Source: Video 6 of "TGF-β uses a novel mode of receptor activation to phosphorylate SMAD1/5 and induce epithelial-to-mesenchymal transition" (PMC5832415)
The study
The authors ask which type I receptors TGF-β uses to cause phosphorylation of SMAD1/5 in cultured mouse, human and dog cells, and what this signalling does.

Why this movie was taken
It is one of a set of three on the same cells (medium alone, TGF-β, TGF-β plus inhibitor). NIH-3T3 mouse fibroblasts (a single clone) stably express ACVR1-IPF, the receptor ACVR1 fused to a circularly permuted YFP and FKBP1A. It is designed to be dim when the receptor is inactive, with FKBP1A bound to it, and to fluoresce when FKBP1A is released on receptor activation. Here the cells received 2 ng/ml TGF-β together with 10 µM SB-431542, a TGFBR1/ACVR1B/ACVR1C kinase inhibitor. Single grey channel, live confocal, 37°C, 3.5 h after addition. The methods give a z-stack every 15 min; a figure legend says 30 min for these cells; about 15 distinct frames fit 15 min. No clock or scale bar.

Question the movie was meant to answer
Does biosensor fluorescence change over time, and where in the cells, when TGF-β is given with the inhibitor?

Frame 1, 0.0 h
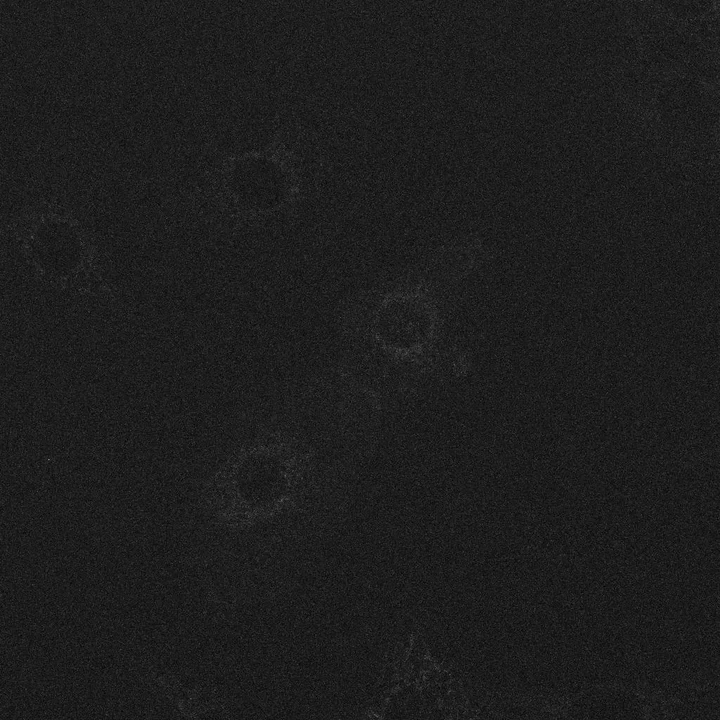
These NIH-3T3 fibroblasts carry a sensor for one early step in receptor activation. ACVR1 is a transmembrane kinase usually associated with BMP signalling. From other work, FKBP1A binds the GS domain of such type I receptors and holds the kinase inactive; when ligand assembles a receptor complex, type II receptors phosphorylate the GS domain and FKBP1A leaves. In ACVR1-IPF that release should let the permuted YFP fluoresce. TGF-β normally binds TGFBR2, which recruits and activates TGFBR1. SB-431542 blocks TGFBR1's kinase but largely spares ACVR1, so the cells test whether TGF-β can open ACVR1 without TGFBR1 activity, or whether TGFBR1 must act on ACVR1 first.

At the start most of the sensor appears to be in its closed, FKBP1A-bound state: four cells, and parts of others at the edges, barely rise above detector noise. The faint signal forms a grainy rim around each dark nucleus and thins outward, with no distinct cell border. A membrane protein excluded from the nucleus and concentrated there is probably in the endoplasmic reticulum, Golgi or endosomes, though the thicker cell centre also favours signal there. This glow may be residual fluorescence of closed sensor, some basal activity or autofluorescence; one frame cannot separate them.

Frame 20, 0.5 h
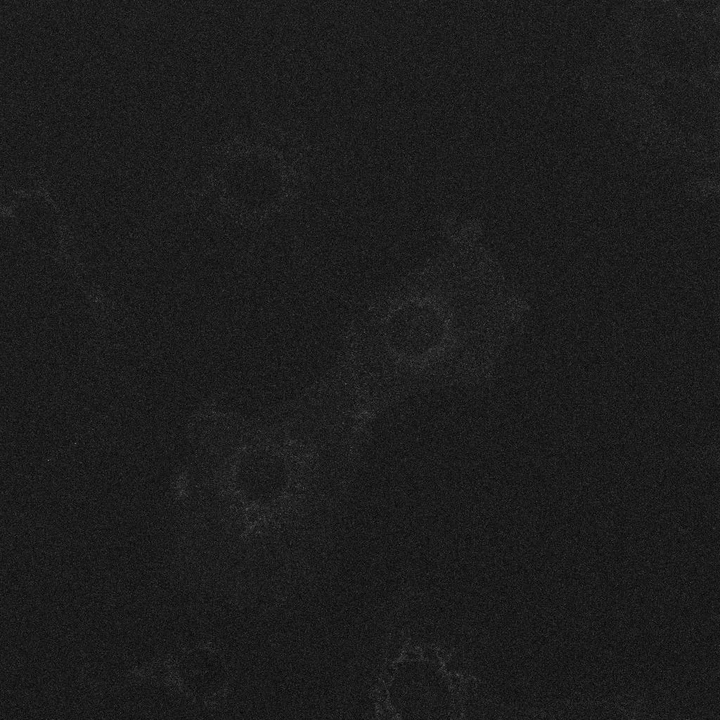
The sensor shows no strong activation in the first half hour, while the fibroblasts go on moving. In other work, TGF-β assembles its receptors within minutes, so a fast opening of ACVR1 could have begun to show by now. In the TGF-β-alone cells of this set the sensor is already about a third to three quarters brighter; here the rims around the central and lower nuclei gain only about 10 to 30% and the upper cell's rim is unchanged, much closer to the medium-alone cells. This fits ACVR1 mostly keeping FKBP1A while SB-431542 blocks TGFBR1, but each treatment is one field of a few cells, and a slower response remains possible.

Faint signal now reaches out from the rims into broad bodies, in the central cell from about 0.3 h and then in the lower cell, while the leftmost cell shifts toward the edge of the field. The two cells are probably spreading or sitting differently in the focal plane; some sensor moving outward or opening there cannot be excluded. With no continuous bright cell border, there is no sign of receptor opening concentrated at the plasma membrane.

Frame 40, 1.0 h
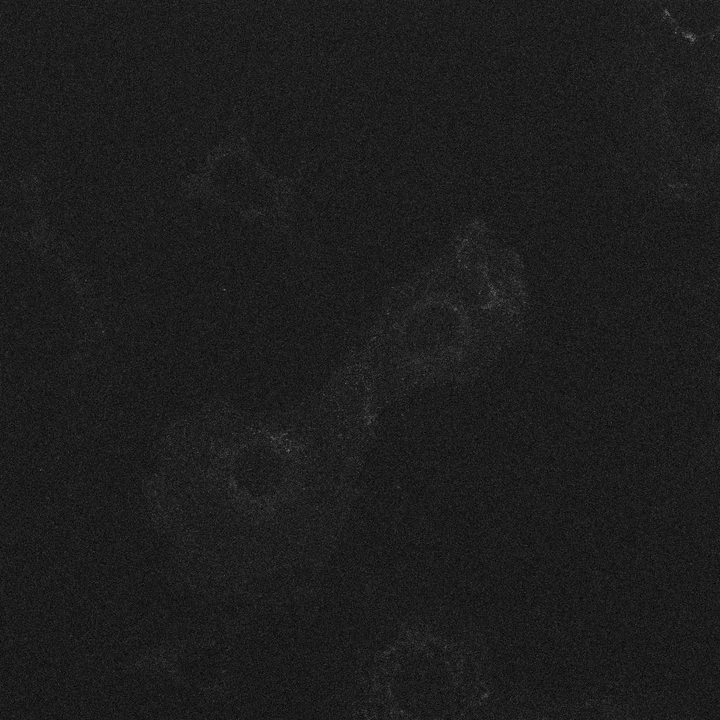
The fibroblasts spread through the first hour while the sensor stays mostly closed. The lower cell now fills a broad, faint body with a visible margin, about a third larger than at 0.5 h, so sensor-bearing membrane extends well beyond the nuclear rim. The central cell's outer margin, away from its lower neighbour, becomes outlined at about 0.7 h, and by 1.0 h irregular folds and grains lie at and just inside it. This is probably ruffling: folded membrane stacks more sensor into each pixel, so the patch can brighten without any ACVR1 losing FKBP1A. Some sensor therefore probably reaches the cell surface, not only internal membranes.

In the lower cell, a small cluster of grains appears beside the nucleus, where Golgi or recycling endosomes often sit. It could be receptor in transit or a little local opening, and only persistence would strengthen the second reading. A brighter streak in the upper cell at the field's edge is equally ambiguous. The central and lower perinuclear rims are little brighter than at 0.5 h, so a general response to TGF-β under SB-431542 is not yet evident.

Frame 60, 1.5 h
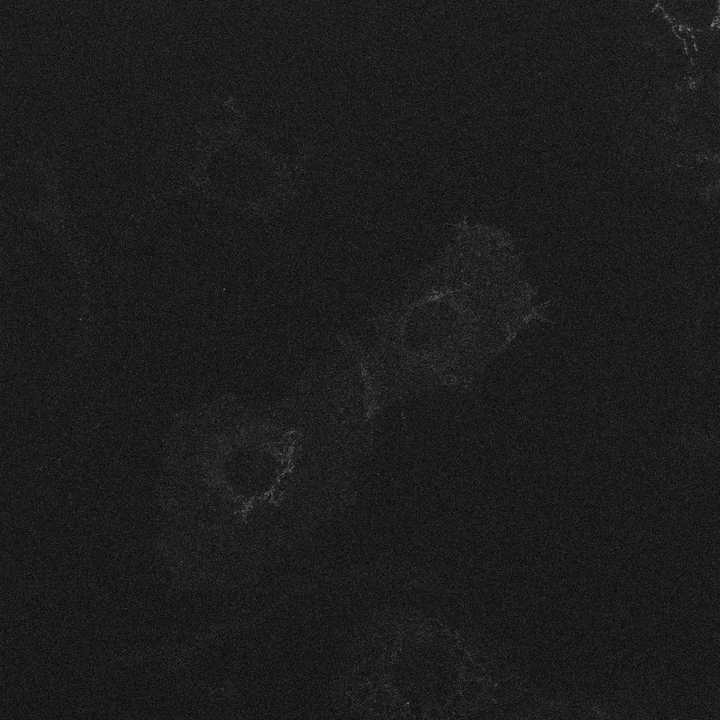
The sensor shows at most a slow, weak rise at 1.5 h, while it marks recognisable membrane compartments. The central cell's body is about half brighter than at the start, the lower cell's only about a tenth. In the lower fibroblast, the grains beside the nucleus are gone at about 1.2 h, when the cell's outer margin is clearer. By 1.5 h a branching ribbon hugs the nucleus on the side toward its neighbour and around below. That shape suggests Golgi, through which newly made ACVR1 would pass, though endosomes are possible. Its absence between suggests a focal-plane change more than steady receptor opening, but local loss of FKBP1A cannot be excluded.

The central cell's folds close into a small ring at its tip at about 1.2 h, probably a circular ruffle, with a bright patch beside the nucleus; both are gone by 1.5 h, when thin spikes line the outer margin, probably filopodia or retraction fibres. A line between the two cells persists throughout, probably their contact, where two apposed membranes would double the signal. The upper cell at the field's edge brightens stepwise along branched strands, much more than its neighbours, so this strong change is not a shared response to TGF-β.

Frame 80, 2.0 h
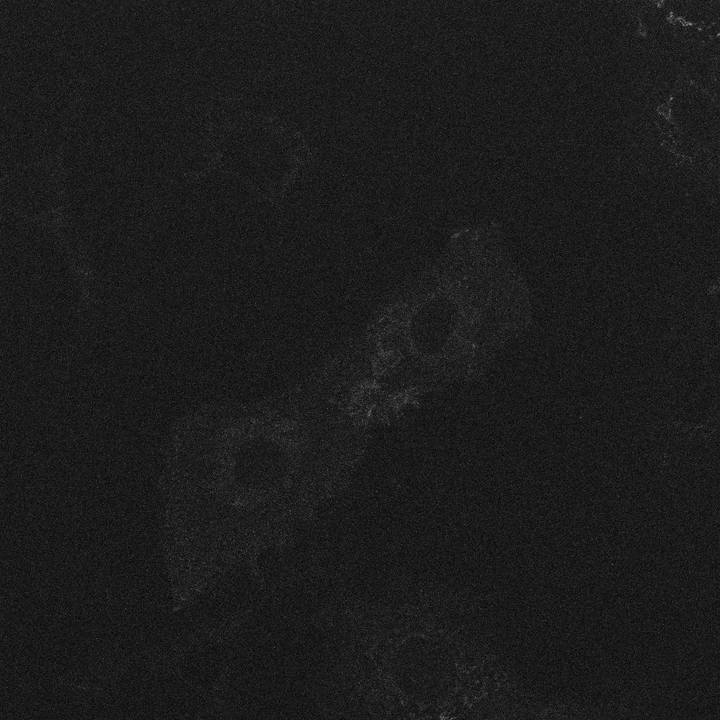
The fibroblasts are reshaping their membranes at 2.0 h, while the sensor's rise stays weak: the central cell's body remains about half brighter than at the start and the lower cell's about a tenth, with little change since 1.5 h. The central cell has withdrawn its outer spikes by about 1.7 h, leaving a rounder margin. By 2.0 h the former contact line is a fringed patch with short fingers fanning toward the lower neighbour. The central cell is probably ruffling over or under that neighbour, so stacked membrane could brighten the patch without receptor opening. Local activation there remains possible, but would need to outlast the folds.

The lower cell's perinuclear ribbon is already gone at 1.7 h, weakening the idea of sustained opening in that compartment; a focal shift or membrane rearrangement fits better. Its faint body now tapers to a clearer point away from the contact. In the upper edge cell, the rim around the nucleus, barely visible before, sharpens while the older strands shorten. Its signal shifts between structures, but it keeps most of the brightness it has gained.

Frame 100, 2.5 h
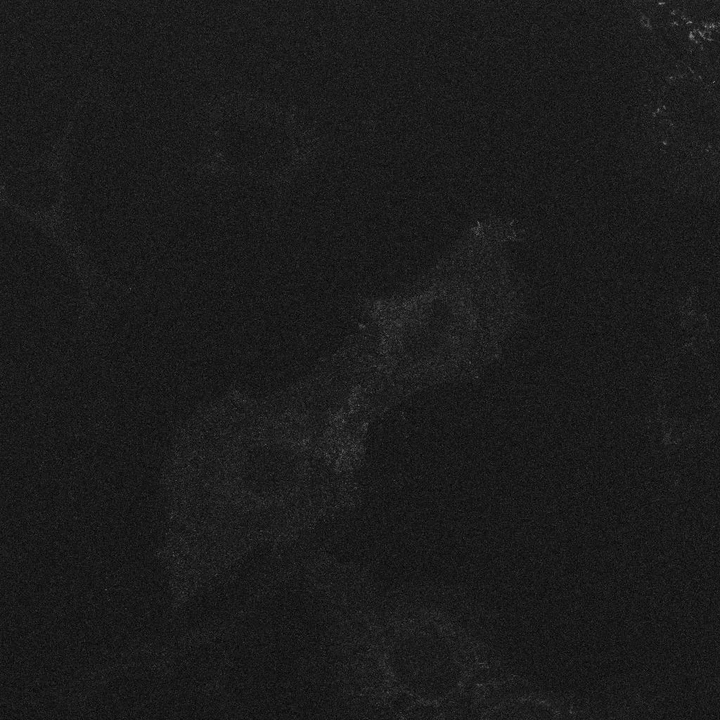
The central fibroblast is probably pushing a lobe over or under its lower neighbour, while the sensor creeps upward without a strong cell-wide opening of ACVR1. The central cell is now about two thirds brighter than at the start and the lower about a third, partly through the patch between them. The fingers at the contact smooth into a wedge by about 2.2 h, and by 2.5 h a grainy patch reaches farther along the neighbour's flank. The patch has outlasted the fingers, which weakens folding as its only cause. However, it moves and changes shape with the contact, so overlapping membranes explain it at least as well as local receptor opening.

At 2.2 h both cells briefly show crescents against the nuclei, again where Golgi or endosomes could lie. By 2.5 h these are gone and the nuclei are veiled by faint, even signal, suggesting focus nearer the upper or lower cell surface. The central cell's outer tip changes from a fold to short spikes. In the upper edge cell the bright strands and rim break into grains. The bottom edge cell, which has been moving into the field, sends a broad process toward the lower cell, and its perinuclear rim is clearly brighter than when it entered.

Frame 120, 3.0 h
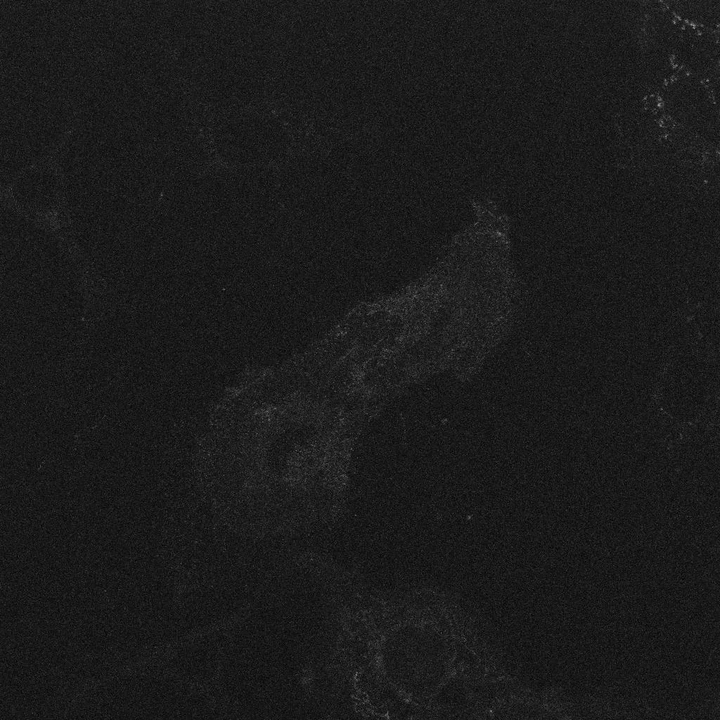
The lower fibroblast is pulling in its rear, while the sensor's weak rise now shows in several cells. Its pointed tail, present until about 2.7 h, has withdrawn to a faint trace, the body is rounder, and the nucleus has moved toward the central cell by most of its own diameter. This is probably actomyosin contraction releasing old adhesions. At its outer margin, parallel streaks appear at 2.7 h and are mostly gone by 3.0 h, as expected of membrane folds rather than lasting receptor activation.

The lower cell is now about 1.6 times and the central cell nearly twice as bright as at the start. Part of this is position: the body has compacted, and signal veils both nuclear areas at once, leaving a dark notch in the lower one. The sensor should not enter the nucleus, so membrane lies above or below it, perhaps the neighbour's lobe or the cells' own surface. The central cell's interior looks more reticulate, possibly endoplasmic reticulum or surface folds.

Grains ring the upper edge cell's nucleus from about 2.7 h, suggesting endosomes or Golgi fragments. The bottom edge cell's rim is about twice its first brightness, with a crescent beside the nucleus. The two faint cells to the left do not follow, so any opening of ACVR1 is weak and uneven.

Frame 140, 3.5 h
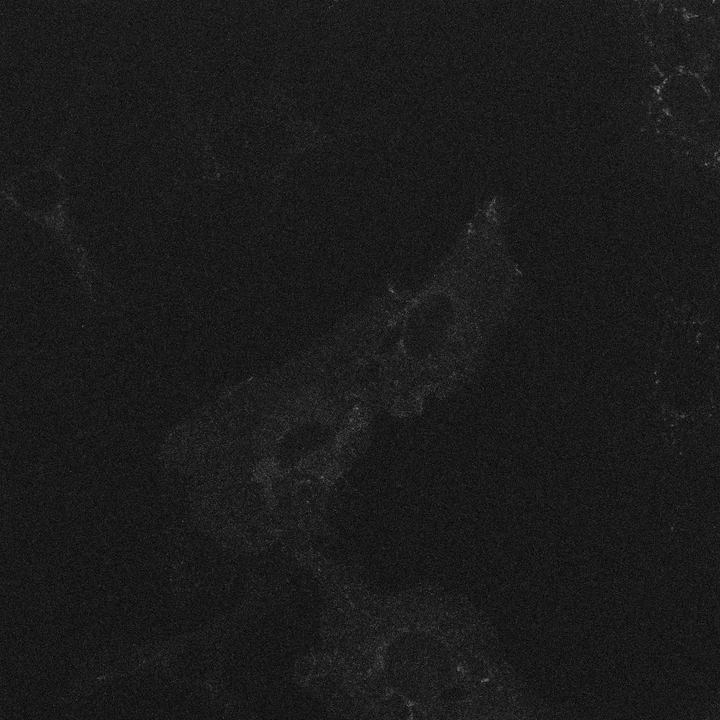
By 3.5 h the sensor has risen modestly, not strongly, in several fibroblasts: the central and lower cells are about 1.5 to 1.6 times as bright as at the start and the bottom edge cell's rim about 2.5 times, while the two faint cells show no rise. Some ACVR1 may have opened, though spreading, focus, sensor amount and that cell's movement into view also contribute. The lower cell pushes a broad, smooth lobe outward, probably a lamellipodium, and the bottom edge cell's process reaches its margin. The central cell narrows its outer tip to a spike and scallops its free margin. A bright band beside its nucleus at 3.2 h thins to a perinuclear rim by 3.5 h, so it was not lasting activation.

The grainy patch now curves around the lower cell's nucleus, separated by a notch from the central cell's margin. It may therefore be the lower cell's own perinuclear membrane, which weakens my overlapping-lobe reading; local opening there remains possible. The upper edge cell's grains become short strands without further brightening.

The TGF-β-alone cells end several-fold brighter, and medium-alone cells also brighten more than these. This fits TGFBR1-type kinase activity helping to release FKBP1A from ACVR1, even without added TGF-β. SB-431542 also blocks ACVR1B/C, and ACVR1B/C activate wild-type ACVR1 under activin A in other work (PMC8280795).

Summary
ACVR1-IPF reports whether FKBP1A still holds the type I receptor ACVR1 inactive. TGF-β normally brings TGFBR2 and TGFBR1 together; here SB-431542 blocks TGFBR1's kinase. At 0.0 h the fibroblasts show only faint, grainy perinuclear rims, consistent with mostly closed sensor in internal membranes. By 1.0 h the central and lower cells have spread broader bodies, and the central cell has folds at its outer margin, so some sensor probably reaches the surface. At 2.0 h fingers fan out near the contact between these cells; at 2.5 h a grainy patch lies along the lower cell's flank, and by 3.5 h signal curves around that cell's nucleus. Meanwhile the lower cell's tail, clear until about 2.7 h, withdraws by 3.0 h and a broad margin replaces it, while a cell from the bottom edge moves in and sends a process to it. The upper edge cell gains the brightest structures, from 1.0 h onward. Behind this remodelling the sensor rises slowly and weakly in several cells, but not in all.

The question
Fluorescence does increase, but modestly: the central and lower cells end about 1.5 to 1.6 times as bright as they began, and the bottom edge cell's perinuclear rim about 2.5 times, while the two faint cells at the left do not rise. Signal lies around nuclei first (0.0 h), then also in cell bodies, margins and near the contact (from 0.5 to 2.5 h), with grains around the upper edge cell's nucleus later. Spreading, focus and sensor amount contribute, so the rise is not purely ACVR1 opening. In the matching movies, the TGF-β-alone cells start brighter and mostly rise about 2.5 to 5.5 times, with a clear gain by 0.5 h; medium-alone cells rise about 4 to 5.5 times, more slowly at first. The inhibited cells thus stay below both. This supports TGFBR1-type kinase activity being needed for full opening of ACVR1. It also shows that much of the rise does not need added TGF-β, so ligand from the cells or medium probably contributes. One field per treatment and different starting brightness limit the comparison.

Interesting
1. Cells of one clone differ widely: the upper edge cell stays brightest from 1.0 h, while two neighbours stay faint throughout. The bright cell may express more sensor, hold it in endosomes, or contain locally open ACVR1. The difference is clear, its cause uncertain. A constant fluorophore fused to the receptor would correct for expression, and an endosome marker would place the grains.

2. Signal gathers near the contact between the central and lower cells (2.0 to 2.5 h), then beside the lower cell's nucleus (3.5 h). Overlapping membrane, Golgi or local receptor opening could explain it; I favour membrane arrangement, with low confidence. Full z-stacks with membrane and Golgi markers, and an ACVR1 inhibitor, would help separate these.

3. The inhibited cells brighten less than cells in medium alone. SB-431542 may block a basal signal through TGFBR1 or ACVR1B/C as well as the added TGF-β; I hold this with low to moderate confidence, since few cells were filmed. Medium plus SB-431542, and medium with a TGF-β-neutralising antibody or an activin trap, would test it. Protrusion and retraction continue with the inhibitor present.

